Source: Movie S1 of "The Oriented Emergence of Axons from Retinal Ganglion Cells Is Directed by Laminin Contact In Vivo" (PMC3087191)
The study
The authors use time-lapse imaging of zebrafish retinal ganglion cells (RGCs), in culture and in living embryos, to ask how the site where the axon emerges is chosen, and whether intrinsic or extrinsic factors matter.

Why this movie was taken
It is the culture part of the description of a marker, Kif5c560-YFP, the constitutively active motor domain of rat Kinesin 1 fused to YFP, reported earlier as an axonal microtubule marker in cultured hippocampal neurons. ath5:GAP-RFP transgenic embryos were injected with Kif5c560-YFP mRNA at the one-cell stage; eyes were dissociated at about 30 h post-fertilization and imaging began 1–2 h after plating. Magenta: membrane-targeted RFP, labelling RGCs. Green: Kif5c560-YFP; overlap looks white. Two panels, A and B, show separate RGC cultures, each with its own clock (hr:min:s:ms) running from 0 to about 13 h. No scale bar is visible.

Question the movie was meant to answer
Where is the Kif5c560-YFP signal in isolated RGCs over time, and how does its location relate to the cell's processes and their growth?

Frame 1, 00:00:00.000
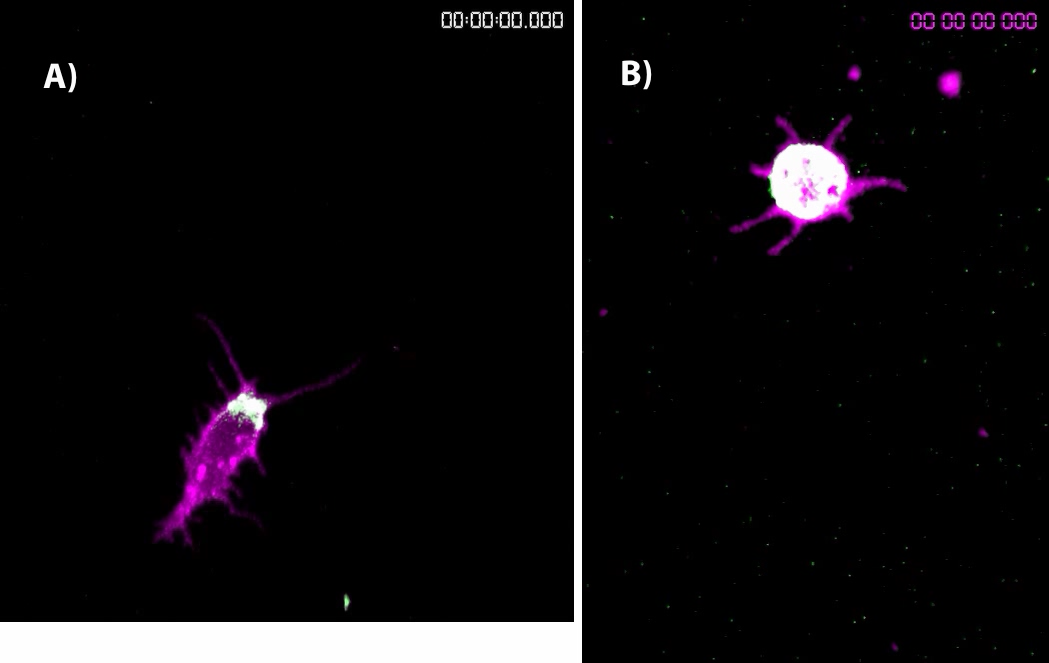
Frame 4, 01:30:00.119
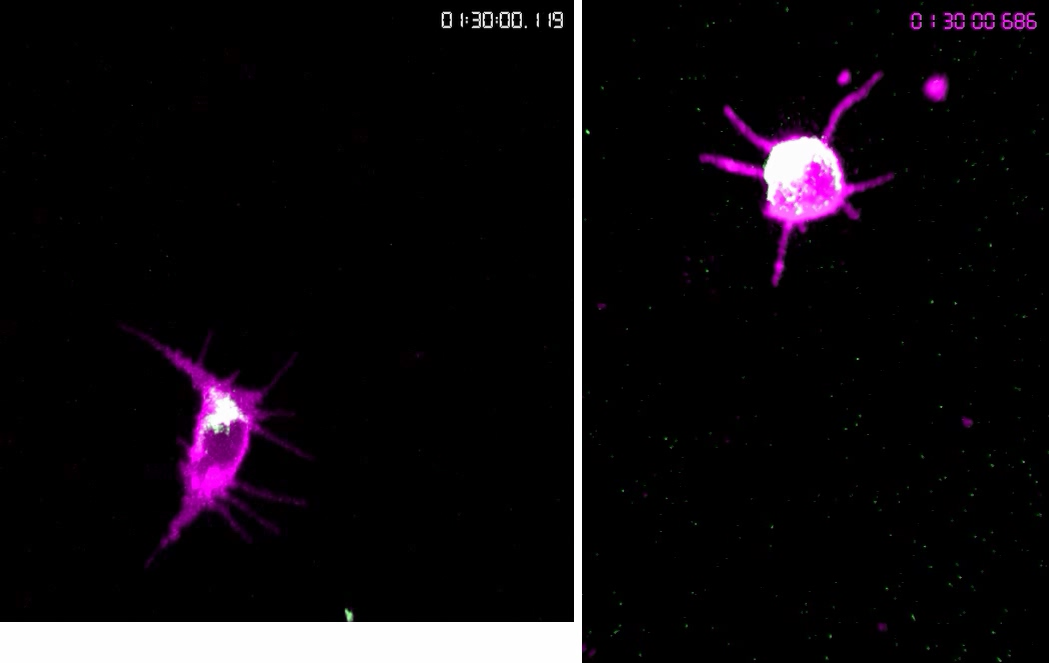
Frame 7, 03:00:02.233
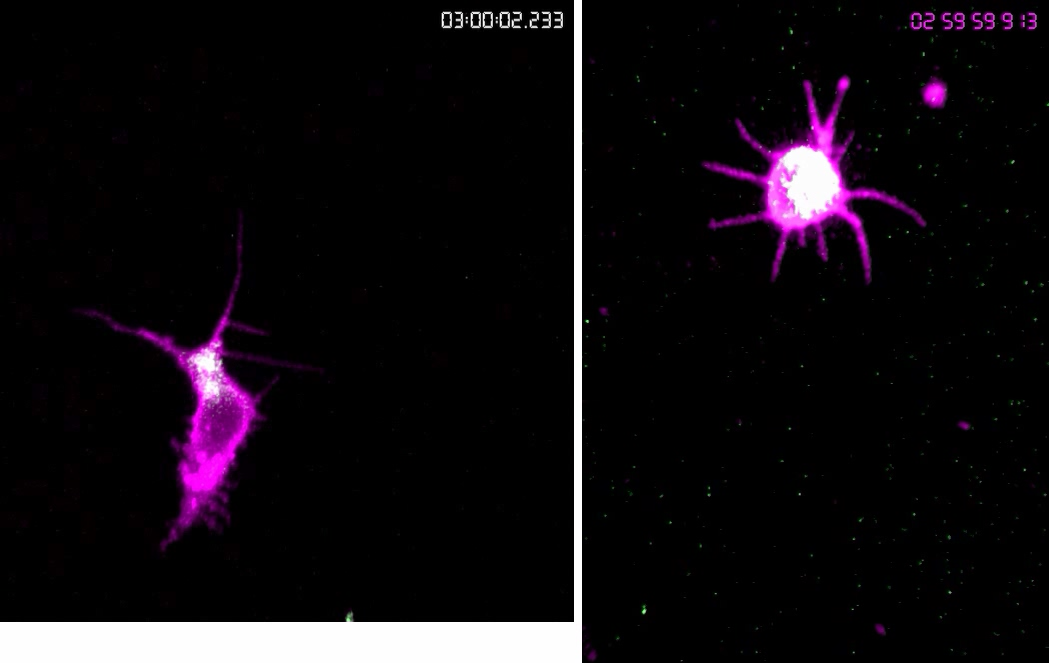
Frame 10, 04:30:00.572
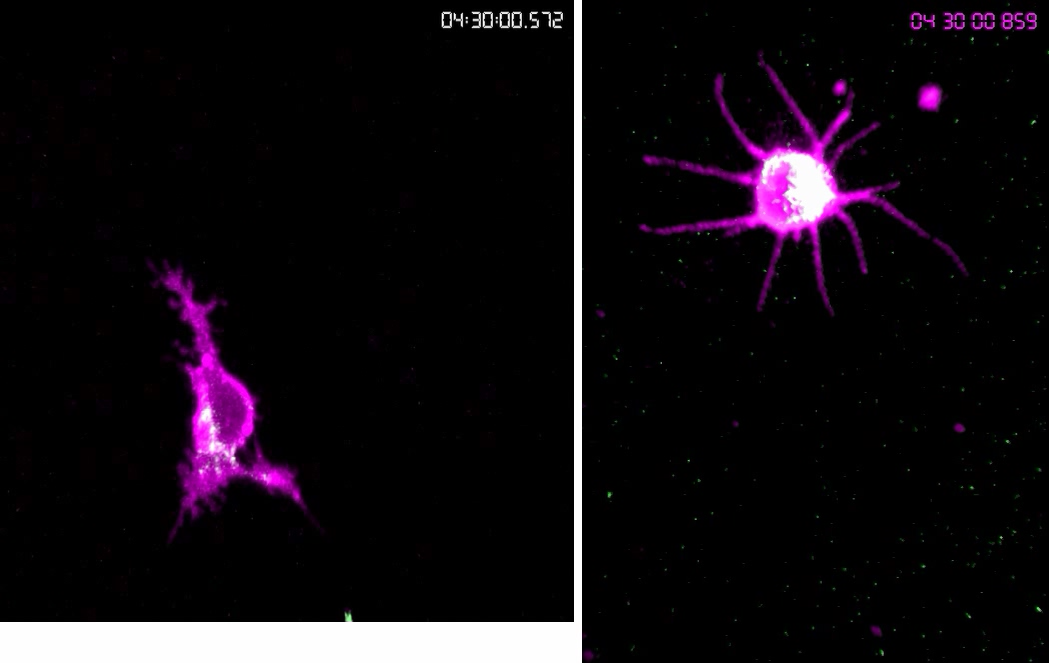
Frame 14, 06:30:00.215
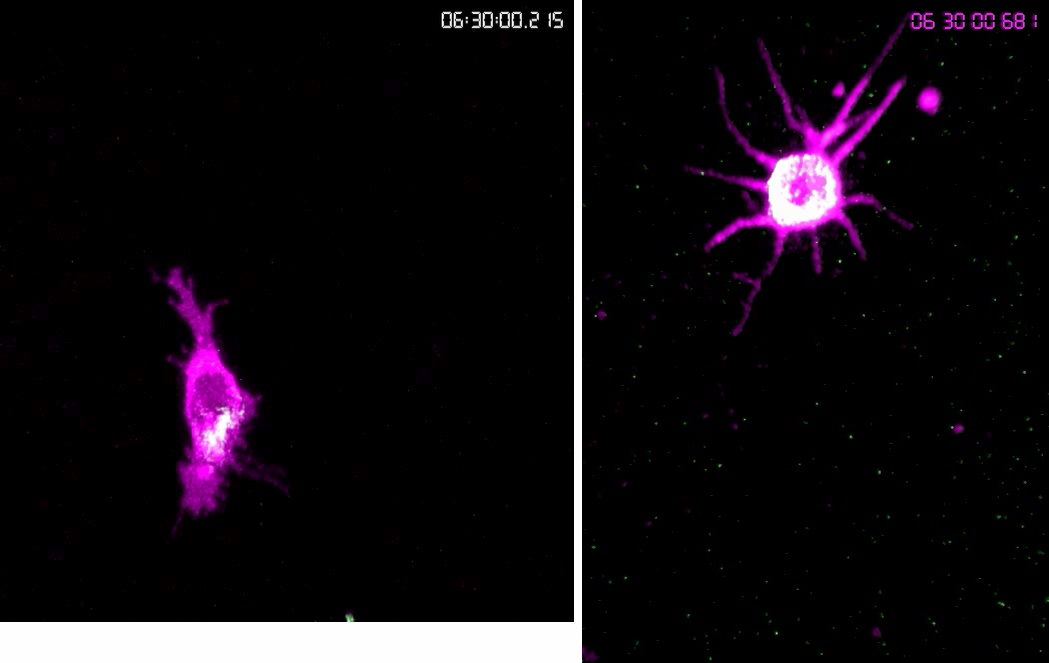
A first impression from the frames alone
A's long process comes from the pole that held the motor at plating, although later residence mostly favoured the other side. Seen: motor sits at the upper pole from 00:00 to 03:00, and that pole forms the neck at 03:00. From 04:30 to 08:30 motor is in the lower pole or lower soma in about seven of nine samples. The upper process nevertheless becomes the axon-like process from 09:00. So the first marked site and the final site match, while accumulated residence in the hours before commitment points the wrong way. Inference: polarity inherited from the retina, or set soon after plating, may survive motor reversals in the form of the retained process. This qualifies the note that there was no fixed early site. With two poles and one cell, chance agreement is about one in two.

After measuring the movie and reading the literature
Axon grew where the motor first sat
In one of two uncued cultured fish retinal neurons the axon grew from the end of the cell that a microtubule-motor marker occupied at the start, although the marker later sat mostly at the other end; the axon side also had the longer process by then, and one cell cannot show that the early position mattered.

The test this idea needs cannot be run here: no movie labels the former basal end of an uncued cell. Of two uncued cells, one (A) grew its axon from the pole first rich in motor; the other (B) did not, or cannot be scored because its soma is saturated.

A young retinal ganglion cell in culture has to choose where its axon will leave. In cell A the Kif5c560 motor starts at the upper pole: 97-100% of the YFP lies in the upper half from 00:00 to 03:30. From 04:30 to 08:30 the lower half leads in seven of nine samples, or six of nine with another soma centre. At 09:00, 93% is in the upper process, which elongates as the axon. The first reader's sequence is therefore real.

It is less paradoxical than it sounds. Over the whole period before the axon the upper half leads in 11 of 18 samples. The later lower-side residence is mostly a pool in the soma. Signal outside the soma is chiefly on the upper side: 64% at 05:00 and 13-14% at 07:30, against at most 4% below. The 38-47% at 03:00 depends on the mask: a smaller one counts the neck as soma. Measured by distance alone, 18-24% lies more than 70 px below centre at 05:30 and 08:00. The upper process is longer in all 14 frames from 03:00, narrowly in three; before that the length measures disagree.

I favour an ordinary account for cell A: fluctuation, as in stage 2 neurons, then an axon from the established, longer process, as in engineered two-neurite neurons. The sequence is seen; the cause is untested. Two things count against a general rule. In cell B the motor visits several other neurites first, and in the bipolar cell of Movie S6 the lower process looks at least as long for a time although the upper becomes the axon.

Inherited polarity stays possible, because the motor is basal in the retina and the authors mention an intrinsic polarity there. Against it stand cell B, the unbiased centrosomes of 33 cultured cells and, in a cued cell, a motor cap abandoned for a laminin-contacting process. One match between two poles is a coin toss.

Figure 1B already shows this cell with arrows at these positions. What is left as new is a remark on one cell, so I score it low.

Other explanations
Pure chance between two poles (about 30%): a match is expected about half the time. For: A agrees, B does not (1 of 2). Against: nothing in one cell can exclude it.

Inherited retinal polarity (about 10%): the motor-rich pole at the start is the former basal end. For: Kif5c560-YFP is basal in neuroepithelial cells and young neuroblasts in vivo (Fig 2A,C); A is elongated 1-2 h after plating. Against: no apical or basal label; no bias of centrosome position relative to the axon in 33 cultured RGCs (p = 0.95); B's first clear offset is away from its axon; in Fig 7A a motor cap is abandoned for the opposite, laminin-contacting process, though that is a cued cell.

Motor-rich pole causes the neck, and the neck is the memory (about 9%). For: temporal order in A. Against: marker only, no perturbation, one cell.

Artefact such as rotation, projection or clipping (about 1%). Against: continuous outline and retained neck from frame 7; Fig 1B shows the same sequence.

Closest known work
Nearest: PMC3087191 (opened, source), Fig 1B plots the same cell. Left as new: only the remark that the first pole and the axon side agree in this one cell, with the residence and entry counts.

PMC12385866 (opened in passages): length, not order, predicts the axon in two-neurite neurons; same logic as the best explanation, no motor marker.
PMC1636330 (opened in passages): cultured zebrafish RGCs are round, then extend and retract neurites before one becomes the axon; no motor marker, no first-site test found.
PMC4805541 (opened in passages): KIF5C motor switches between neurites via the cell body, with actin waves; no first-pole test found.
PMC9635826 and PMC9635824 (opened in passages): kinesin-1 fluctuation and microtubule retrograde flow; no first-site test found.
PMC13538037 (opened in passages): soma-initiated oscillation primes axon choice; no first-pole memory test found.
PMC3173449: abstract opening only. Jacobson 2006: seen only through citations.

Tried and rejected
Cell B as a second test: saturated early, small wandering offset, first clear offset opposite to the axon; counts against generality.
Cell B for the entry rule: entries go to several neurites before the axon, so the rule is kept for cell A only.
S14 and S15: laminin dictates the site.
S6: centrosome marker; its bipolar cell B speaks by eye against a simple longest-process rule.
Widest point as soma centre: jumps, so the opened-mask centre is preferred; both are reported.
Residence as evidence for the lower pole: rejected for A because signal outside the soma is mostly on the upper side.

